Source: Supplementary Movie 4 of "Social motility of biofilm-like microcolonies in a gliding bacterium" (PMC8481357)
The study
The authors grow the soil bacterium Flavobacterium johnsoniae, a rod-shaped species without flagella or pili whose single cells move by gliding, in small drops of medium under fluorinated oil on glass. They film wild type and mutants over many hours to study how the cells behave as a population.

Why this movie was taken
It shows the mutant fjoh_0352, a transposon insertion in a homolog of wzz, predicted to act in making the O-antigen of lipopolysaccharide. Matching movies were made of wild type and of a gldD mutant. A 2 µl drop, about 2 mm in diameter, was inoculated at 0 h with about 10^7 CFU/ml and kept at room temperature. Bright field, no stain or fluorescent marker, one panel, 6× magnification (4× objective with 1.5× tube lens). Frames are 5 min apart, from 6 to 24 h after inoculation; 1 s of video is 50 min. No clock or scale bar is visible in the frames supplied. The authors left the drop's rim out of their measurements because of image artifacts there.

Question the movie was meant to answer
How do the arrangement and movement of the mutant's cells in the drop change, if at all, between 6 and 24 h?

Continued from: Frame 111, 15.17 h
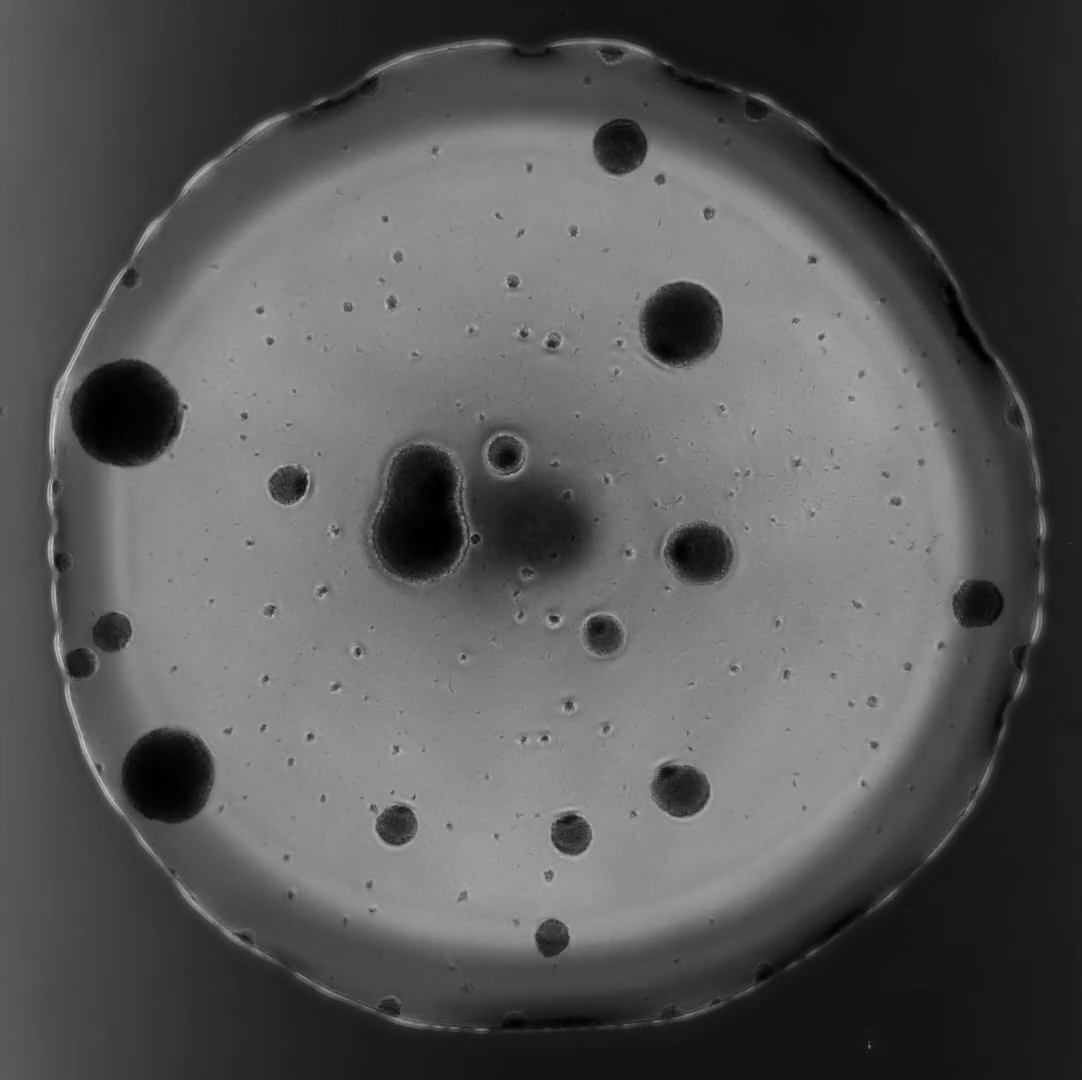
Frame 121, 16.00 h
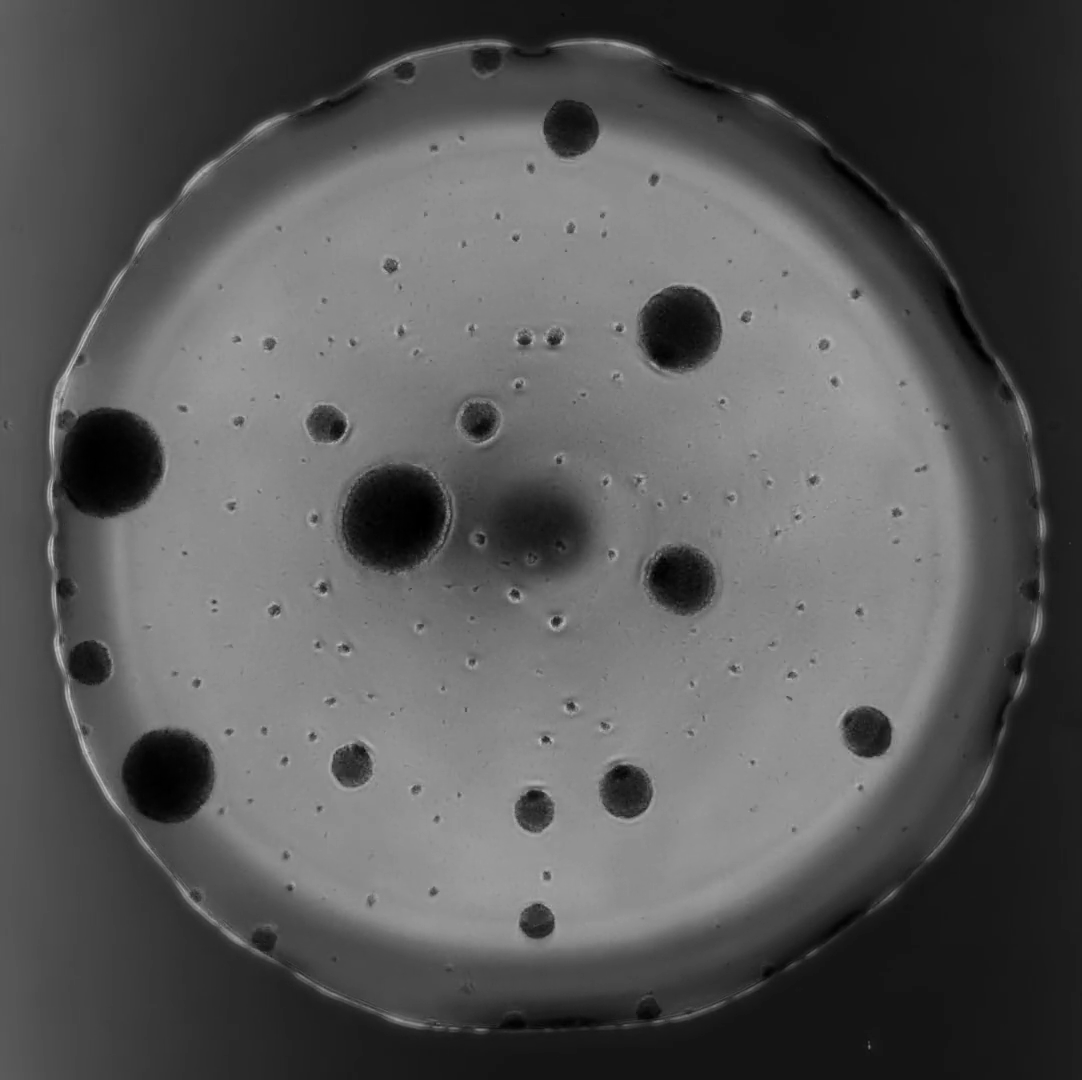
The mutant's microcolonies keep coarsening: two fusions in 50 min cut 16 bodies to 14, and the large merger left of centre completes. That body is still oval at 15.33 h and nearly round only by about 15.75 h, ending near 220 µm wide, close to its partners' summed volume. Its relaxation outlasts the 5–15 min of most earlier mergers, as expected if larger bodies flow more slowly under the same cohesion, though a stiffer matrix could contribute. Near the left rim, two small bodies are one by 15.33 h; right of centre, a small body meets a larger one by 15.58 h and is absorbed by 16 h.

One right-hand microcolony travels about 350 µm at 7 µm/min. Several top and bottom bodies drift leftward, so a current may contribute, but others diverge and two large ones stay put.

Free threads are scarcer while clumps grow to 20–35 µm, strengthening the case for second-generation microcolonies built from loose cells.

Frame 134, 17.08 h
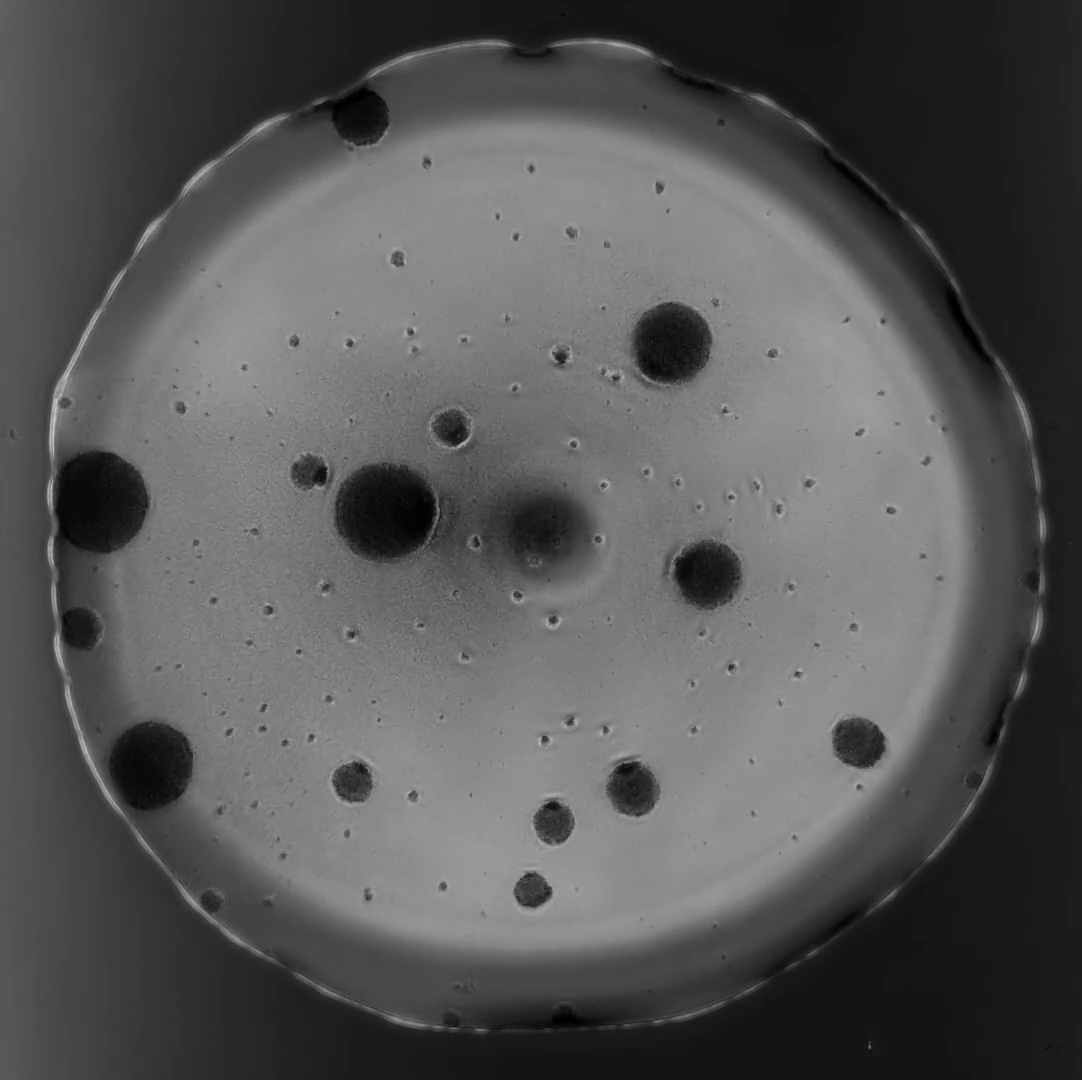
The mutant's largest microcolonies have probably begun to disperse, the first reversal of the long aggregation. From about 16.5 h fine grain appears around the body left of the drop centre and then spreads through the left half, most likely released cells. All 14 main microcolonies persist, yet the four largest narrow by about 5–12%, roughly 15–30% in volume, while most small ones hold their size. Edge blur could bias those widths, but grain and shrinkage together favour shedding. Nutrient or oxygen shortage inside big bodies is one possible trigger; weakened adhesion is another.

The cells still fuse where bodies meet. Two small clusters on the upper rim touch at 16.08 h and are one by 16.25 h; the uppermost large microcolony then travels along the rim, touches that product at 16.58 h and largely absorbs it by 16.75 h. Cohesion therefore survives while shedding starts. Elsewhere, a small body drifts to within about 15 µm of the large left one by 16.92 h and stays distinct, and a pair of small clumps above the centre is probably one by 16.75 h.

Mobility is now uneven: the uppermost body covers about 430 µm, fastest near 13 µm/min, then nearly stalls after this fusion while most others shift far less.

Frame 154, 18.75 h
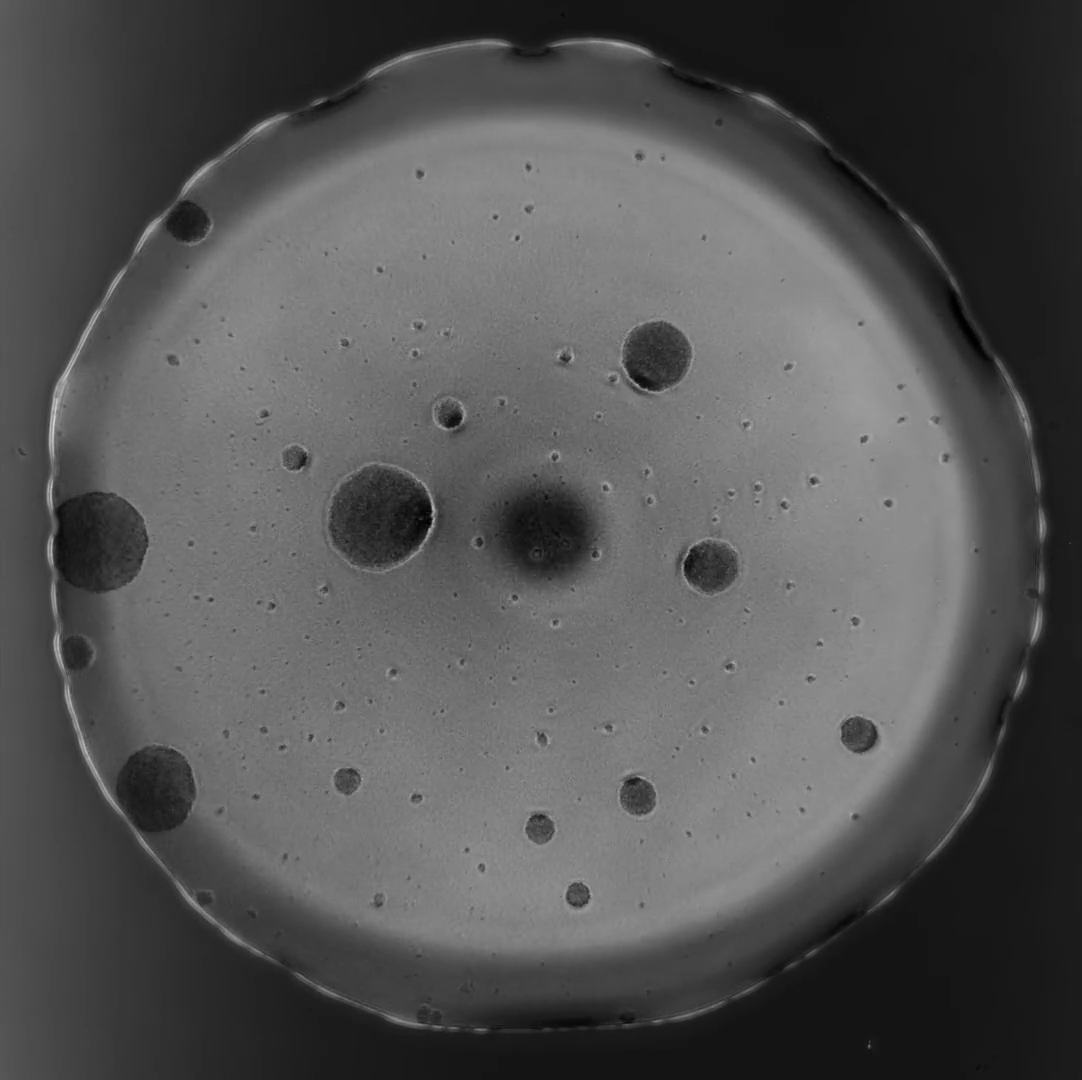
The mutant's microcolonies are now shedding cells across the whole population, so dispersal has overtaken cohesion. All 14 persist without a fusion, but the smaller ones, still near full size at 17.08 h, narrow by about 20–35%, losing roughly half to two-thirds of their volume. Small and mid-sized bodies lose a broadly similar 20–35 µm in diameter, which fits release from the surface. Fine grain, probably freed cells, spreads from the left half through most of the drop, and many tiny clumps shrink.

The largest bodies behave differently. The one left of centre and the two at the left rim narrow until about 18.2 h, then widen again by about 10% while becoming paler, the central one from about 183 to over 200 µm; the upper-right one turns slightly later. Their cells are probably loosening or the bodies flattening, so widening need not mean growth. Starvation, low oxygen or enzymatic loss of adhesion could drive this; none is visible.

Motility continues: the uppermost microcolony creeps along the rim until 18.17 h, then covers nearly 300 µm in 35 min while most others move far less.

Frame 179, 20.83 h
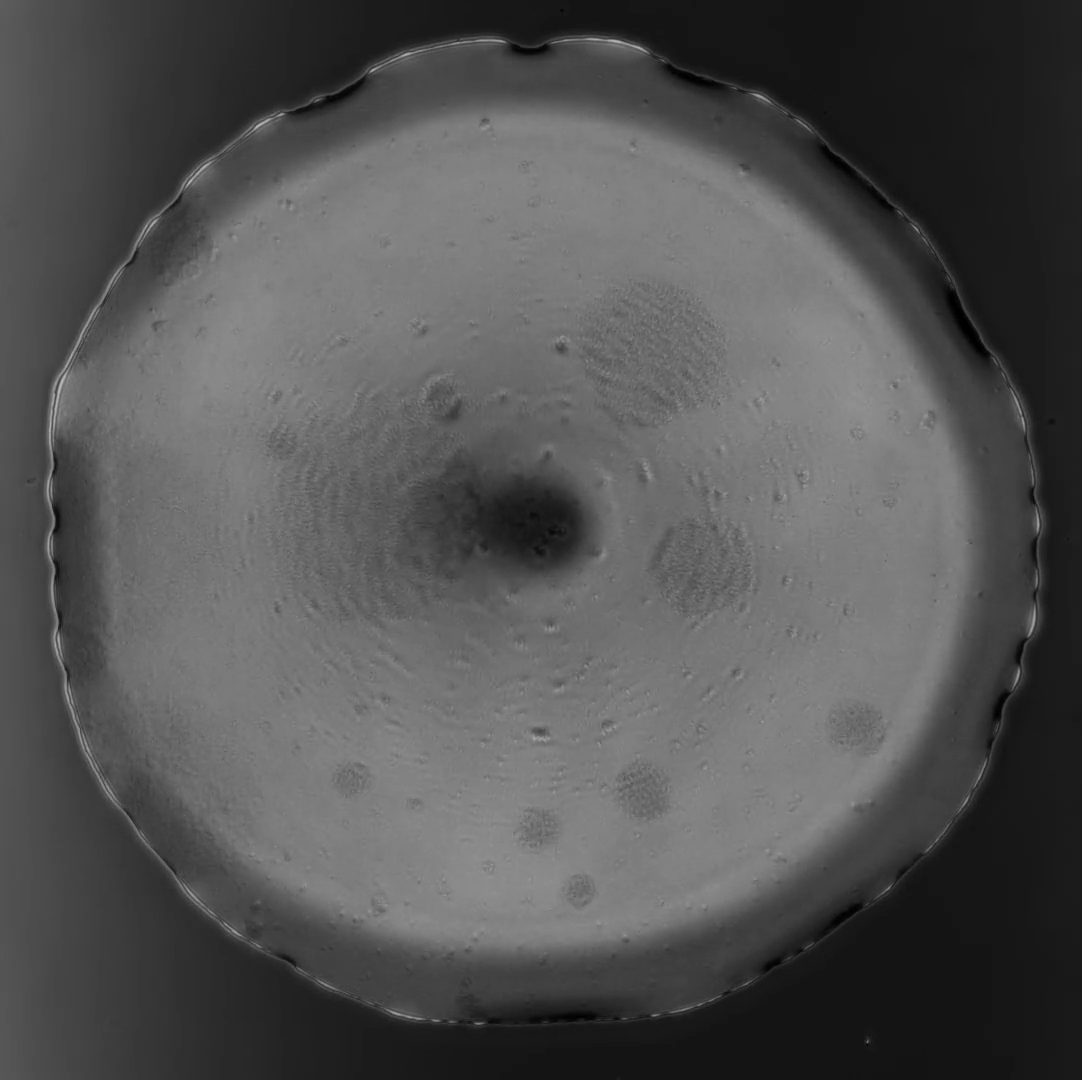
The mutant's microcolonies are coming apart, spreading in place into broad, pale, grainy patches. The largest, left of centre, doubles from about 210 to over 400 µm at roughly 100 µm/h, with an indistinct final margin, and the two large bodies at the left rim spread and fade alike. This supports my loosening-or-flattening reading: growth alone would require an improbable sevenfold gain if it stayed spherical.

Breakup is staggered by size. Large bodies spread from the start, the upper-right one mostly after 19.4 h. The small lower ones pale from the start but hold their width until about 19.7 h; by 20.83 h they widen from about 50–75 to 60–110 µm, losing over half their contrast. Larger bodies may exhaust oxygen or nutrients sooner and trigger release, though weakened adhesion through ageing could look similar. The patches stay nearly round, so cells probably escape in all directions, by gliding or passive spreading.

Travel has nearly ceased: the uppermost body moves about 80 µm by 19.08 h, then stalls. Cells no longer pull together as coherent units, and no clear fusion follows where the large patch reaches small neighbours. Ripples concentric with the drop are probably optical, so they do not establish cell alignment.

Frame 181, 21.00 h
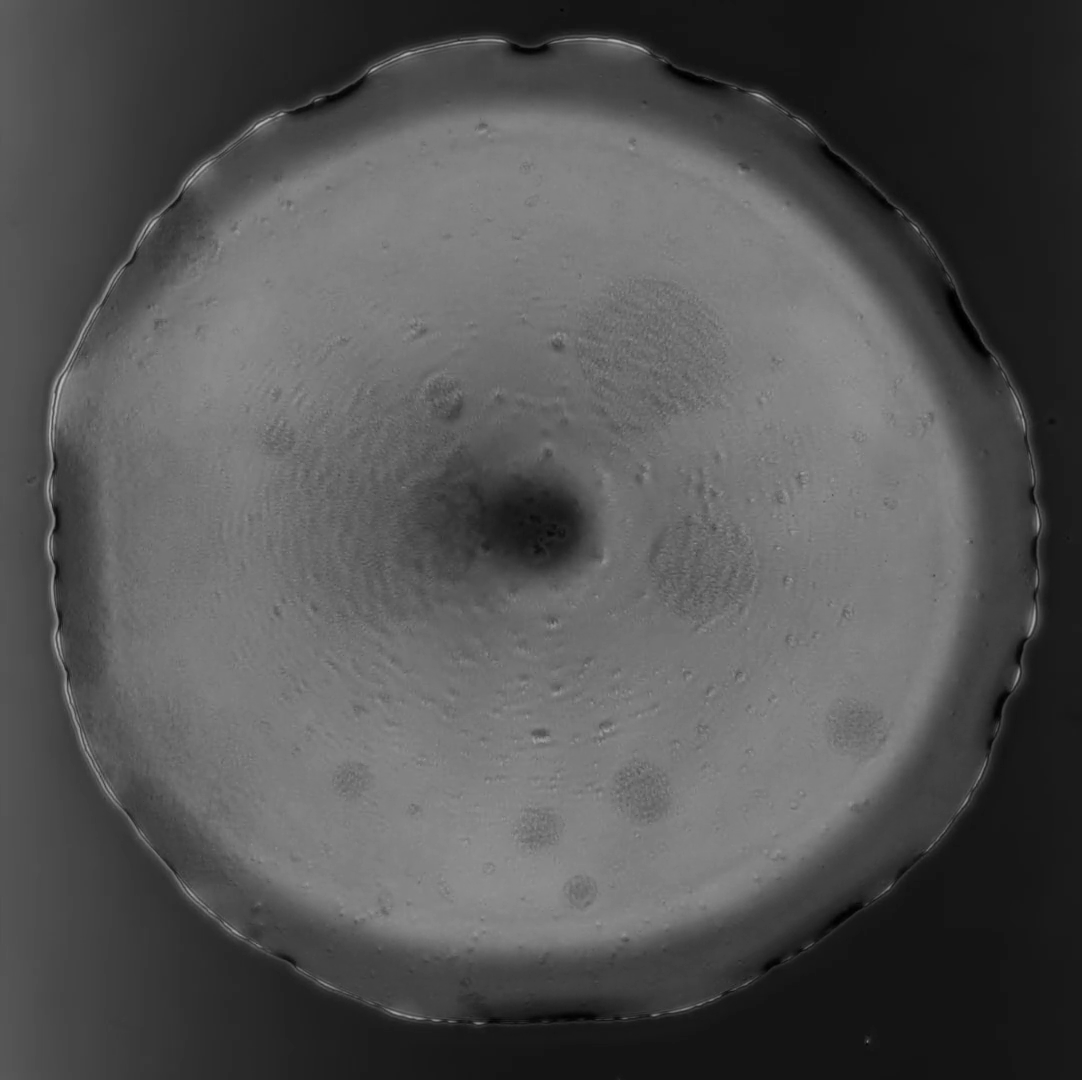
The mutant's large microcolonies keep loosening in place, with no sign of renewed cohesion. In 10 min the upper-right patch widens slightly, from roughly 290 to 300–320 µm, its grain thinning as its edge blurs, while the one right of the drop centre gains perhaps 10 µm, near the measurement limit. The largest, left of centre, is paler still, and its margin is now too indistinct to measure reliably. Spreading together with fading suggests that the same cells are covering more floor, probably as adhesion between them weakens, though division could add some.

The small lower bodies stay in position but are loosening as well: they gain up to about 8 µm in width and lose roughly 10–25% of their contrast. They are still compact beside the large patches, so the size-dependent lag continues. The compact clump beside the expanding upper-right patch stays distinct, and no bodies fuse or travel appreciably. Loosened cells therefore neither haul their colony nor visibly absorb neighbours, although individual gliding cannot be resolved here. The fluctuating shade along the left rim is an imaging effect, not evidence of cells moving there.

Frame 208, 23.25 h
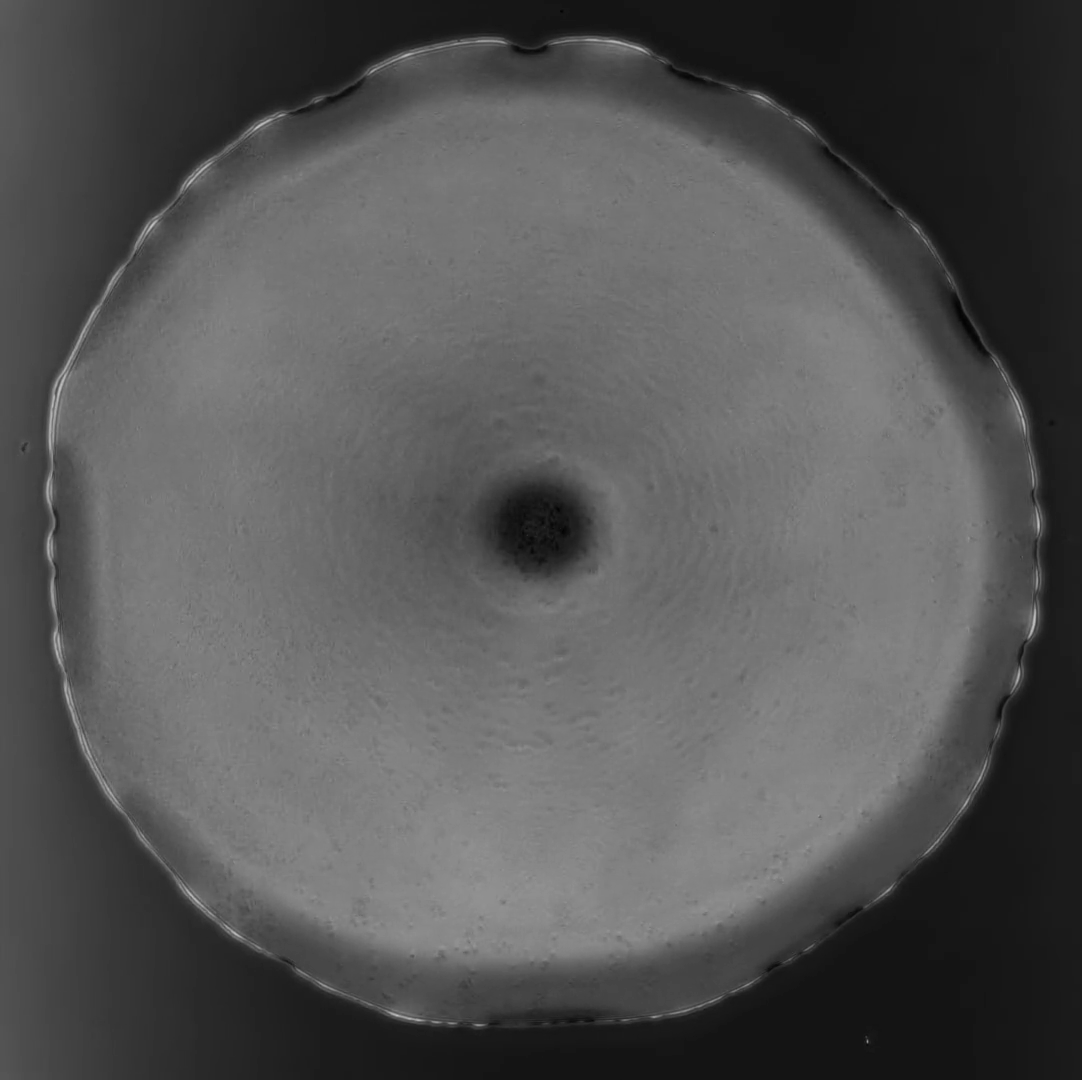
The mutant population completes its return to a dispersed state: every large microcolony comes apart, and cohesion has collapsed at all sizes. The upper-right patch spreads and fades by about 21.75 h, and the one right of the drop centre merges into the background around 22.2 h. The small lower bodies pale as they widen modestly, leave only traces at 22.17 h and are essentially gone by 22.5 h, so they lag the large ones but follow the same course. Most tiny second-generation clumps vanish too, which suggests a drop-wide trigger, perhaps spent nutrients or oxygen, rather than conditions inside big bodies alone.

Widening before fading, into fairly even fine grain, favours release of cells over death in place, though lysis of some cannot be excluded. Little changes after 22.5 h; only small remnants persist, mainly near the lower and right margins. With fjoh_0352 disrupted, the population therefore still aggregates, fuses and disperses; whether timing or size is altered needs the wild-type movie.

